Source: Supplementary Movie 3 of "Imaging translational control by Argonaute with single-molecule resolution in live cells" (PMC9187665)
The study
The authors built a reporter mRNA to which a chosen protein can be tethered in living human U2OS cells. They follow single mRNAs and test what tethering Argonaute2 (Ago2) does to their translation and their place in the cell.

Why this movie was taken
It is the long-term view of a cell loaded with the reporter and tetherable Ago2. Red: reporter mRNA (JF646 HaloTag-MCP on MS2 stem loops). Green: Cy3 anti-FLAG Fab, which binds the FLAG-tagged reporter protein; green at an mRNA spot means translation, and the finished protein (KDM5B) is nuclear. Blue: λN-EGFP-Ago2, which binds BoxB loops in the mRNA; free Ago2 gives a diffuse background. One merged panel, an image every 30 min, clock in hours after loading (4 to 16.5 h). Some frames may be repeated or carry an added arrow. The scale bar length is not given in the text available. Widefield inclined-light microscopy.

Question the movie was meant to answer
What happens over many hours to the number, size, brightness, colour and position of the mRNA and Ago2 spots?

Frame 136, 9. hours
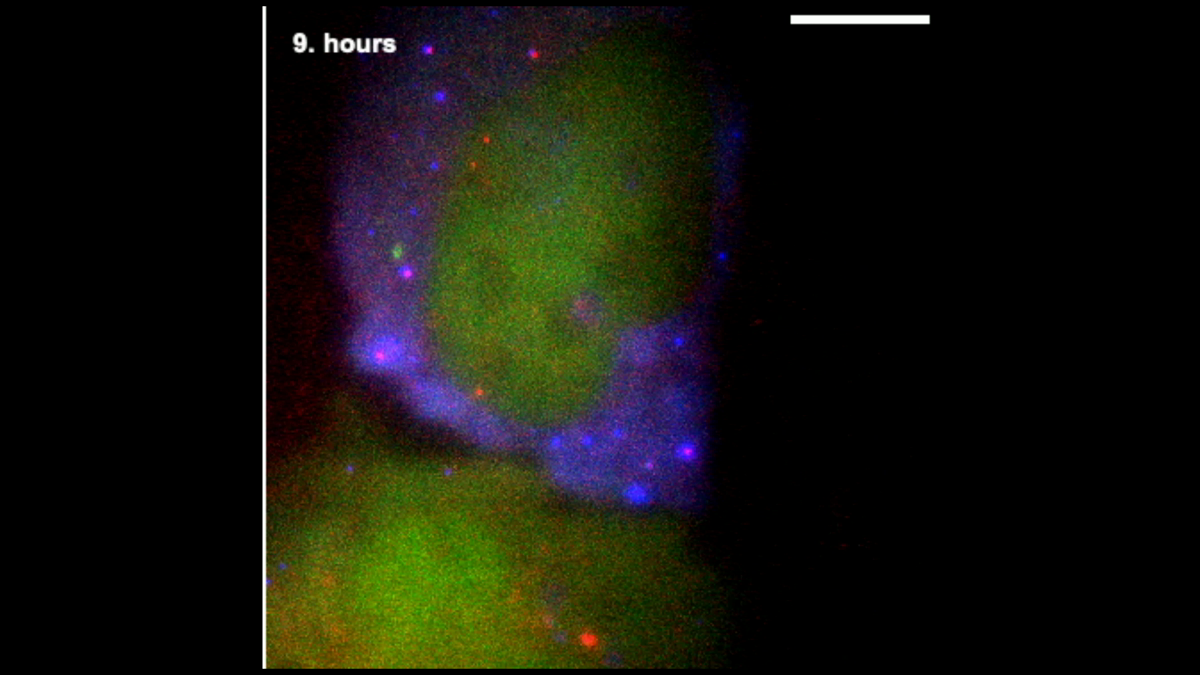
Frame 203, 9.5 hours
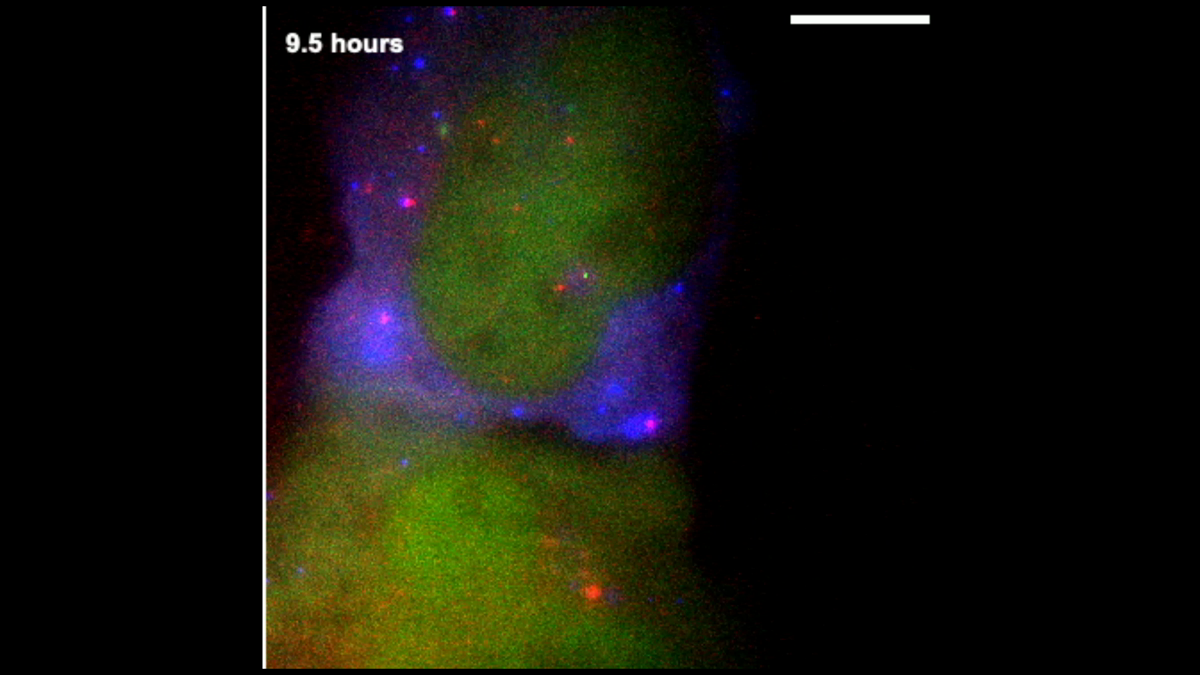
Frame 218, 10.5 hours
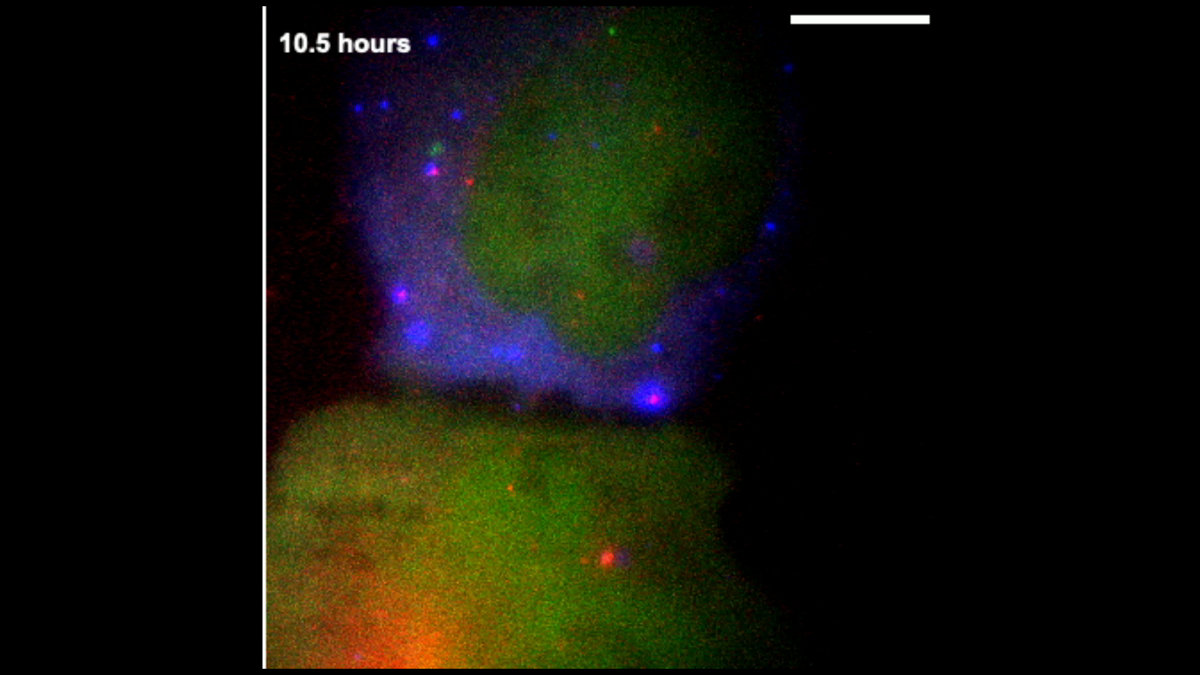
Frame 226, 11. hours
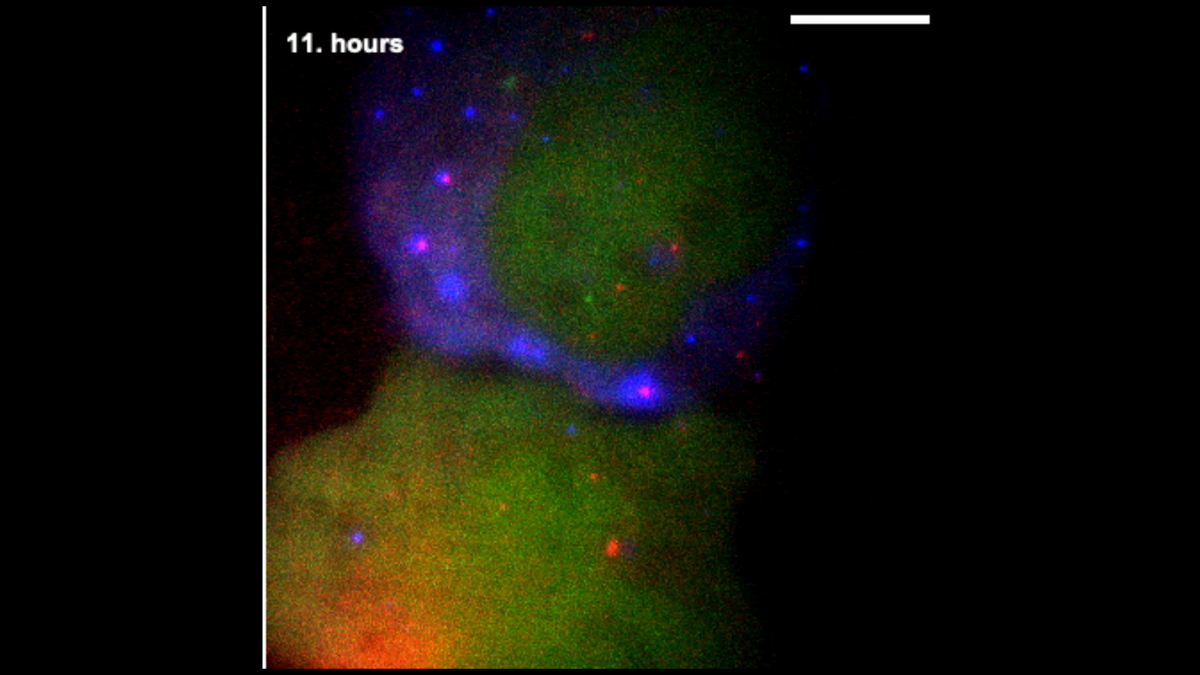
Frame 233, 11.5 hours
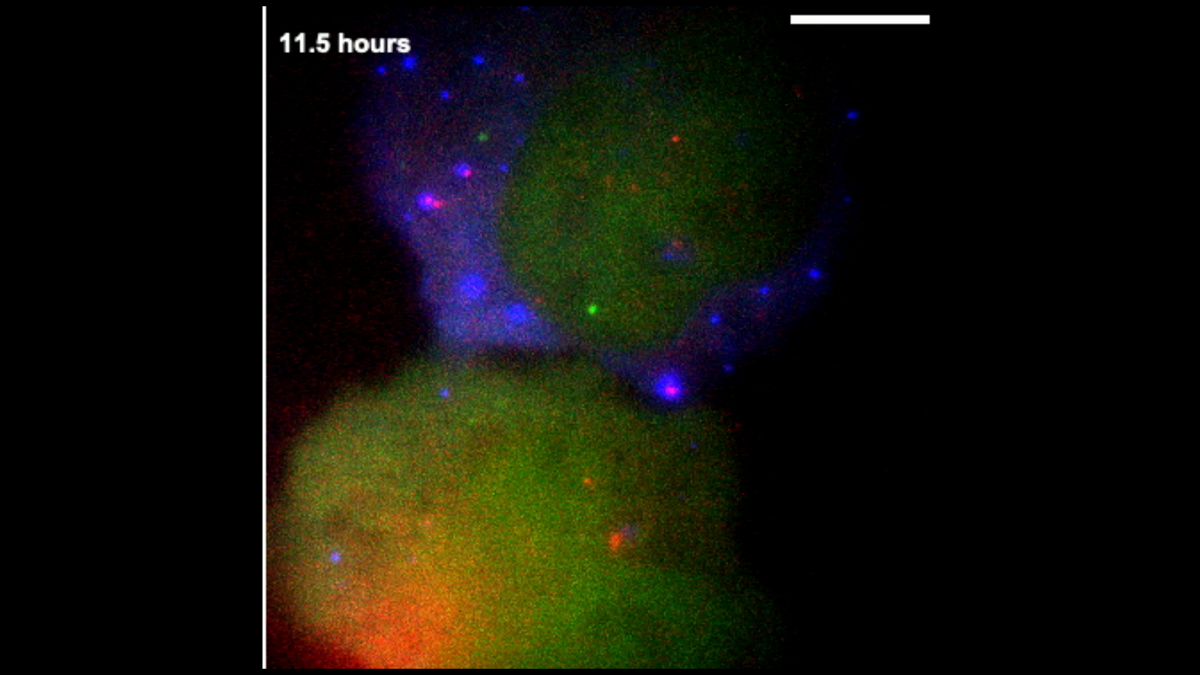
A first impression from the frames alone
Only some touching Ago2 bodies fuse: one pair merges and rounds within an hour, while others lie close or touch and part. Frames: the arrowed Ago2-mRNA complex and the largest Ago2 focus lie near each other for hours, form one elongated body at 9.5 h, and are round by 10 h. In contrast, two mRNA-free bodies beside the nucleus come close at 11.5-12 h and move apart. An Ago2-mRNA complex touches an mRNA-free body at 13 h and is separate at 13.5 h, and two outer foci near each other at 16 h also part. Known: simple liquid droplets usually coalesce on contact, while surface layers, ageing, tethering or active transport can block fusion. Inference: fusion may need a particular material state, matched composition, or compression. The successful merger happened as the cell margin retracted. Overlap in depth at a single time point could mimic contact.

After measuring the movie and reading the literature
Selective fusion of Ago2 bodies is not shown
In one human cell, one pair of Argonaute-2 bodies clearly became a single round body, but none of four pairs seen close together and then apart showed measurable contact, so this movie cannot show that only some touching bodies fuse.

Some bodies of tetherable Ago2 carry silenced reporter mRNA. The first reader proposed that only some of these bodies fuse on contact. That needs a real fusion and real contacts that failed. In this one cell the first is seen once clearly; the second is shown in none of the four parting pairs tested.

What cannot be tested comes first. There is no z-stack, Ago2 is saturated, images are 30 min apart, and my contact test has no decisive positive control: at 9.5 h the merging pair's dip (246) lies inside the range expected for separate bodies (172-255), and some plainly separate pairs also read high.

The merger rests on persistence instead. Two bodies about 4.8 um apart at 9 h appear as one elongated body at 9.5 h (aspect ratio 1.74) and one round body at 10 h (1.04), single in all 14 images to 16.5 h. Against it, partner identity between 9 and 9.5 h is inferred, and the body's area later falls at times to near one pre-merger body. The source paper already cites this movie for coalescence, and Fig. 3A shows the same body much larger in Ago2 from 9 to 10 h.

The four parting pairs are resolved, 1.4 to 4.3 um between centres, with dips inside the range for separate bodies (for example 160 against 160, and 72 against 70). The 11.5-12 h pair was never closer than about 3.7 um in these images. A thin or unseen contact remains possible.

Two events were missed. An mRNA-free pair at 10.5-11 h becomes one near-round body at 11.5 h: a probable merger, though a partner may have left. A left-margin pair overlaps at 9-9.5 h and parts by 10 h. This second case counts against simple fusion on contact, unless it is overlap in depth, which cannot be settled here. It also sat in a retracting edge, so retraction does not always bring fusion.

Movie 2 (one puromycin-treated cell, 10 s per image) shows one pair resolved about 1.3-1.6 um apart for minutes, then merging and becoming compact in about 4 min. Another pair overlaps, separates and later appears merged, with identities followed by eye. So closeness at one moment, or one separation, does not mark a pair as unable to fuse.

Committed reading, about 70%: ordinary coalescence sampled too sparsely to judge failures. Cause (composition, ageing, tethering, compression) is untested. The nearest opened papers are the source itself and PMC9366894, where stress granules fuse and separate and dock with P-bodies. Nothing new is established.

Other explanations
1. Composition decides fusion: about 5%. For: the clear merger had one mRNA-bearing partner. Against: a probable merger of two mRNA-free bodies, and a Movie 2 merger of mRNA-bearing ones. N is too small to test a rule.
2. Transient docking or partial arrest by ageing, surface layer or tether: about 15%. For: left-margin pair overlaps then parts; in Movie 2 an Ago2-rich body and an mRNA spot overlap at about 490 and 650 s, are apart at about 690-1050 s, and appear merged by about 1250 s (identities by eye). Against: projection overlap explains both; not testable here.
3. Compression at the retracting edge promotes fusion: about 5%. For: the one clear merger coincides with retraction, and the Movie 2 merger is near the edge. Against: the left-margin pair also sat in a retracting edge and parted. Untested.
4. The merger is lasting overlap in depth, or one partner left: about 5%. For: area drops to 284 and 227 px later, and partner identity is inferred. Against: one compact body in 14 of 14 images.
5. Tracking errors over 30-min gaps affect all histories, especially 13-13.5 h and 16-16.5 h; this weakens the 'part' claims too.

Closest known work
Nearest: PMC9187665 (source, opened): reports coalescence in this same cell and time. What differs: no non-fusing pairs are discussed.
PMC9366894 (opened): stress granules fuse and separate in live cells; P-bodies dock with stress granules. Different granules, but contact without lasting fusion is described.
PMC8514506 (opened): fusion of in vitro droplets, 30 ms to 1.8 s at 3 um radius; no Ago2 bodies.
PMC3179929 (opened): GW/P bodies with Ago2 at the centrosome; no fusion passage found.
PMC11788481, PMC8811844, PMC8758715 (not opened; search text only): arrested coalescence and interface-stabilised condensates.
Left as new: only an unproven suggestion that some Ago2 bodies overlap and part.

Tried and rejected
Two detection scripts returned nothing, probably timeouts; redone. Brightness conservation: impossible, Ago2 saturated. Area conservation: unusable, the same body fluctuates widely (for example 466 to 210 px in 30 min; the merged body 1023 to 284 px). mRNA spot off-centre as incomplete mixing: rejected, other bodies show a similar offset, consistent with channel misregistration. Flank-sum test as proof of the merger: rejected, since the expected range includes the observed value and clearly separate pairs also read high. For the mRNA-free pair at 10.5-11 h the expected dip is clipped at 255 and the observed dips are 209 and 208, so two bodies were still resolved.

